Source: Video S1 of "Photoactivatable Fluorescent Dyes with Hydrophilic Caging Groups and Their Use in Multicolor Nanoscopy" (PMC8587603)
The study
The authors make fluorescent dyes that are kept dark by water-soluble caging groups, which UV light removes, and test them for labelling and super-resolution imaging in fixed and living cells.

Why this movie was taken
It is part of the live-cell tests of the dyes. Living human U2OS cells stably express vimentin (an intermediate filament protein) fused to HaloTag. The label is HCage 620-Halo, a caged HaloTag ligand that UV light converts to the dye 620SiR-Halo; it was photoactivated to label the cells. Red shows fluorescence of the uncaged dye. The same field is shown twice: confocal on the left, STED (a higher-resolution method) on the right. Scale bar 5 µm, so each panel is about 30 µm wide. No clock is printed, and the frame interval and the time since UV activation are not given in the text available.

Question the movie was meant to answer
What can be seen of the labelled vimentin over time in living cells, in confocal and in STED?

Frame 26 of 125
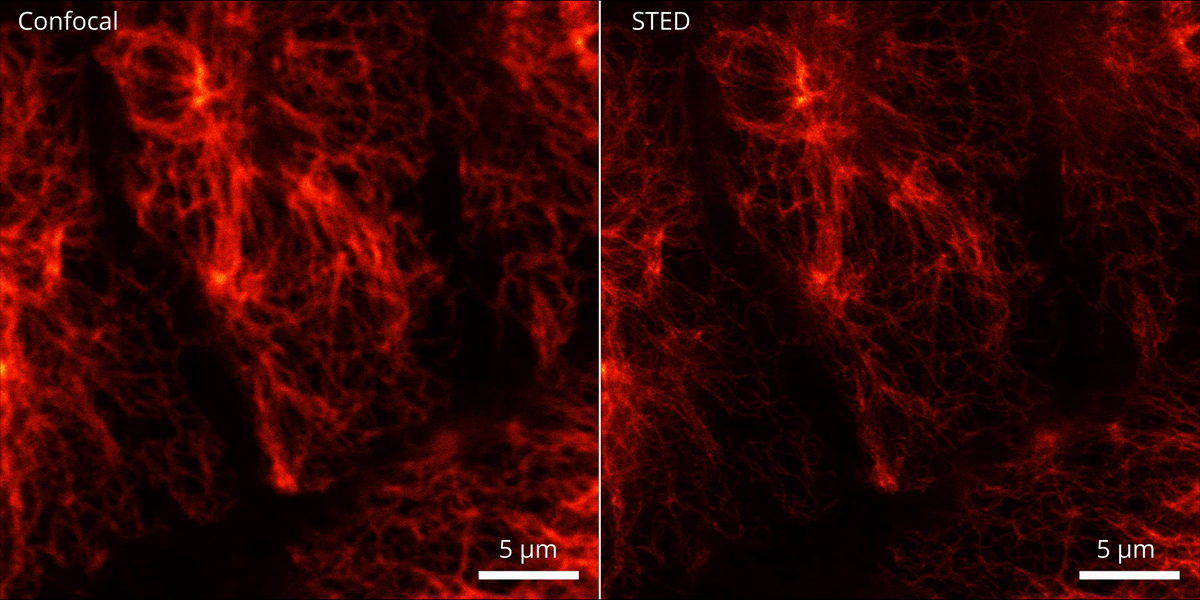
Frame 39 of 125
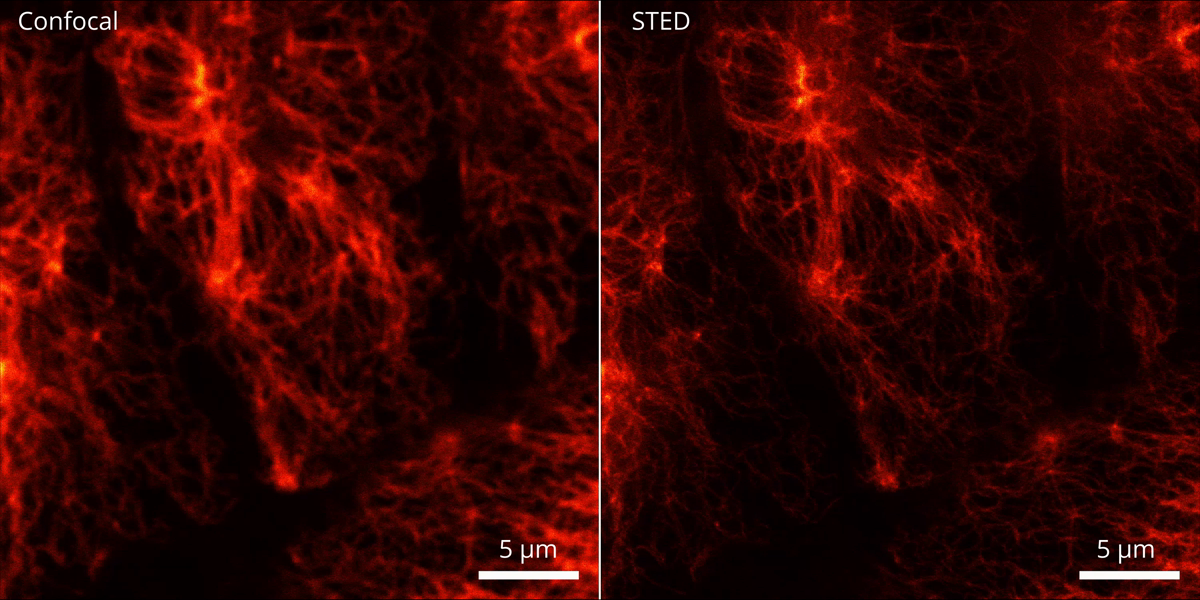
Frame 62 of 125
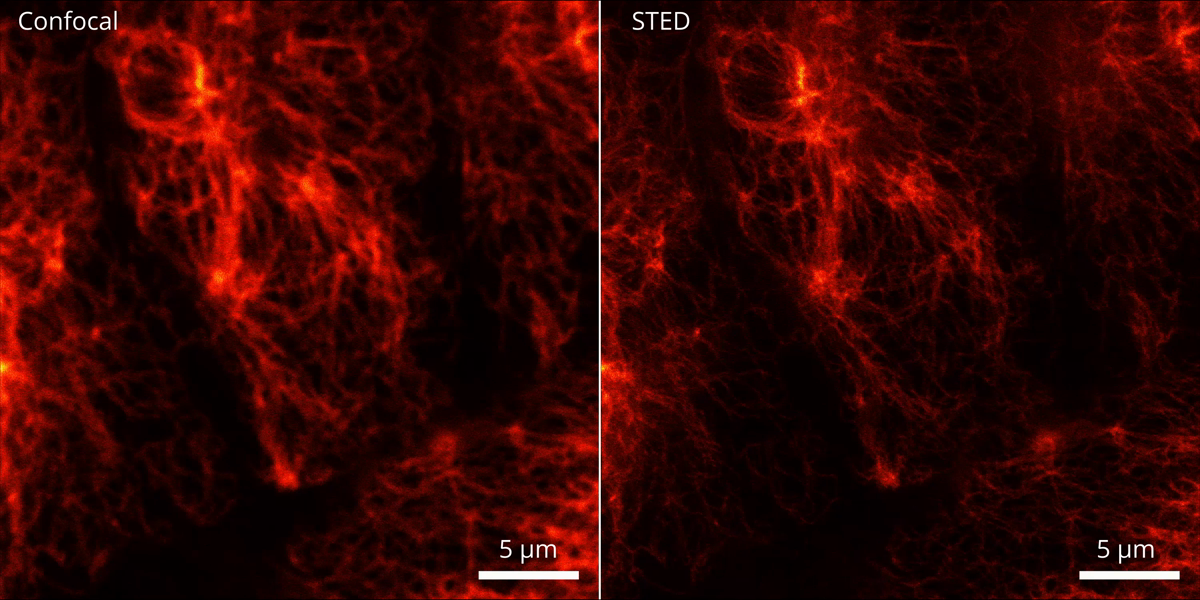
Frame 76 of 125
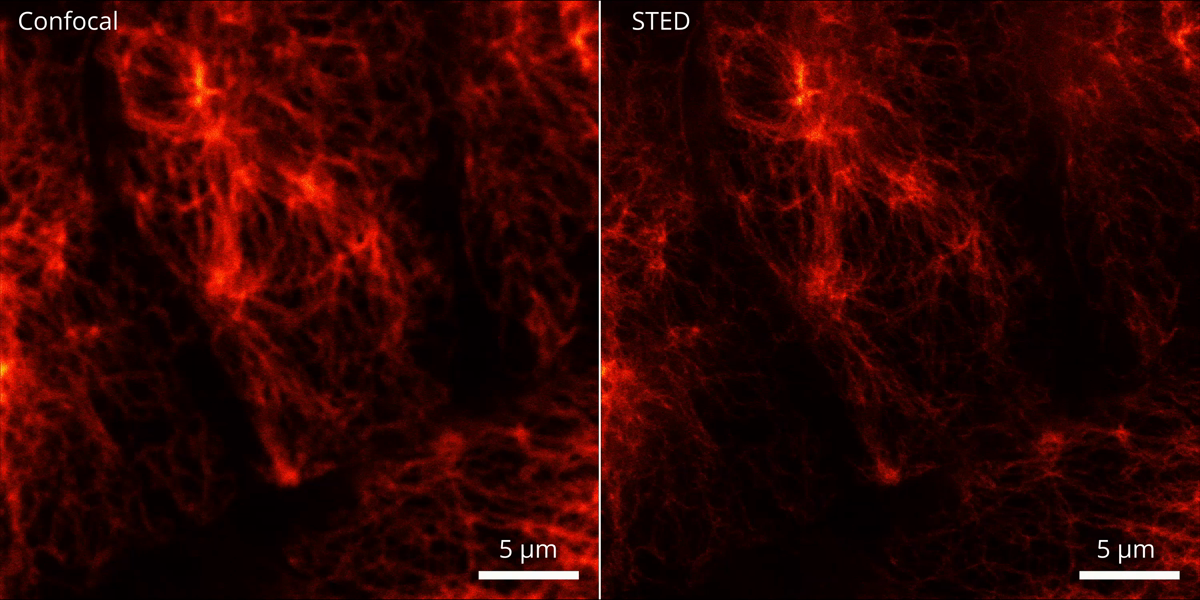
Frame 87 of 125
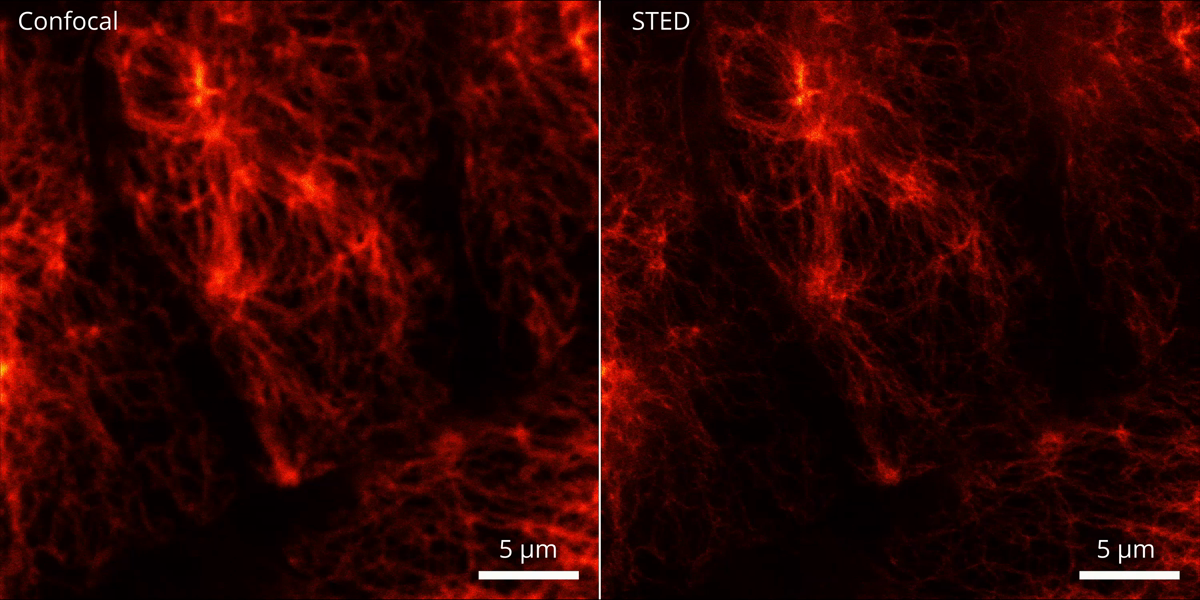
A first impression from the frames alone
Vimentin condenses into two lasting foci at a cell's border while the neighbouring edge empties. Seen: vimentin along this border is diffuse at frame 20. By 39 it is gathered into two compact foci, which persist to the end in both modes with strands radiating from each. One brightens by about a quarter at 101 while the field fades. The edge facing the tip loses signal at 39. Inference: bleaching and late labelling cannot raise one focus while its surroundings fall, so filaments are probably being pulled into fixed points, such as adhesion-linked or plectin-rich junctions, as the margin withdraws. A tangle, or a local rise into focus, is the alternative.

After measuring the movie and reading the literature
Vimentin knots already there from the start
Two bright vimentin knots at one cell's edge were already present in the first scans rather than forming mid-movie, and they drift inward by under a micrometre; why one of them later brightens, mostly in the confocal view, cannot be settled without depth images.

The finding says vimentin at one cell's border condenses into two lasting foci while the neighbouring edge empties, and proposes fixed anchors. Everything here concerns two foci on one border of one cell. No z-stack, adhesion marker or plectin marker exists, so the cause cannot be tested directly.

The 125 video frames hold ten acquired images, 20 s apart by Fig. S7. Frame 20 is image 2, frame 39 is image 4, and labelling is still rising between them. Displayed intensity follows the paper's photon curve.

Both foci exist and last. But in STED 2 of 2 are visible in the first image and clear in the second, with focus-to-surround ratios of 2.45 and 2.91 that rise gradually. The left one merely looks diffuse in the confocal panel early. The edge facing the tip does not empty at frame 39: it gains in confocal and is flat in STED. What empties is the space beneath the other cell's withdrawing tip and, more gently, the inner mesh. Both foci move inward, by about 0.45 and 0.8 um, while other cell bodies barely move. They are not fixed points.

The late brightening is real for the left focus: 23% in confocal at frame 101, but 8% in STED. Its confocal/STED ratio climbs from 0.81 to 1.29, towards the field's 1.35. Background subtraction does not remove this, and only 1 of 63 other bright nodes rises as much. Vimentin added at one height should raise both modes alike, so I favour a pre-existing knot at a sloping margin sliding into the focal plane, at about 50%.

Several results weigh against that. The right focus is not exceptional: 3-7 of 63 other nodes match its rise in ratio. A low starting ratio predicts later gain among other nodes in STED as well as confocal, and does not predict a rise in ratio (rho about 0), so slower fading of hazy label would fit too. The left focus also sharpens 1.25-fold in STED, and its STED signal rises about 25% relative to the fading field. Modest real compaction is therefore a live rival, about 30%.

The other two movies cannot test it. The paper mentions vimentin dynamics in one phrase, and Fig. S9 shows similar knots in another live cell 20 s after activation. The nearest paper opened, PMC12127793, tracks live vimentin filaments on this time scale; nothing demonstrated here goes beyond known knots and motion. New foci forming at fixed anchors are not supported.

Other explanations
1. Real local compaction of knots already present, as the margin withdraws: about 30%. For: foci and margin move inward; the strip gains relative to the field in both modes (C 0.87 to 1.14, T 0.99 to 1.12, image 4 to 9); F1 sharpens in STED too; inner mesh dims. Against: confocal/STED discordance at F1; absolute STED strip signal falls slightly (49.7 to 46.6).
2. Late labelling plus uneven fading: about 13%. For: labelling rises to image 4 (S7), which covers the frame 20-to-39 change; hazy nodes fade less in both modes. Against: an absolute confocal gain at image 9.
3. Fixed adhesion- or plectin-linked anchors: about 3%. Against: the foci predate the event and move. No adhesion or plectin marker was imaged, so anchoring is untested.
4. Whole-stage focus drift alone: about 4%. Nodes in other cells also gain (x 459, y 101: 1.44x confocal), but low-ratio nodes do not rise in ratio together.

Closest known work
Nearest, PMC12127793 (opened, passages): MoNaLISA nanoscopy of vimentin in living cells; lateral motion constrained over seconds, passive and active forces over minutes. Same: live super-resolved vimentin on this time scale. Differs: single-filament tracking; border foci not seen in the passages read.
PMC6590062 (opened, passages): vimentin knots with emerging filaments in spreading RPE1 cells. Differs: near nuclei, lasting hours.
PMC13322966 (opened, passages): fibrillar adhesions anchor vimentin through plectin 1f, the kind of mechanism the reader proposed; no edge foci forming in minutes seen there.
PMC5371867 (opened, passages): STED of vimentin and adhesions in fibroblasts.
PMC12989643 (listing only): review of vimentin remodelling.
Left as new: nothing demonstrated; at most, unproven modest gathering at one pre-existing edge knot.

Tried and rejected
Reading each video frame as a time point: rejected, 10 images only. Display non-linearity: rejected against S7b. Lateral confocal-STED offset: 0.3 px (that script crashed afterwards and was rerun as). Whole-field lateral drift: other cell bodies within 1 px per image. Brightness or STED background as cause of F1's low ratio: rejected. Edge emptying at 39: the stated margin rises. Low starting ratio as specific evidence for focal entry: tested, not specific, so dropped as support.

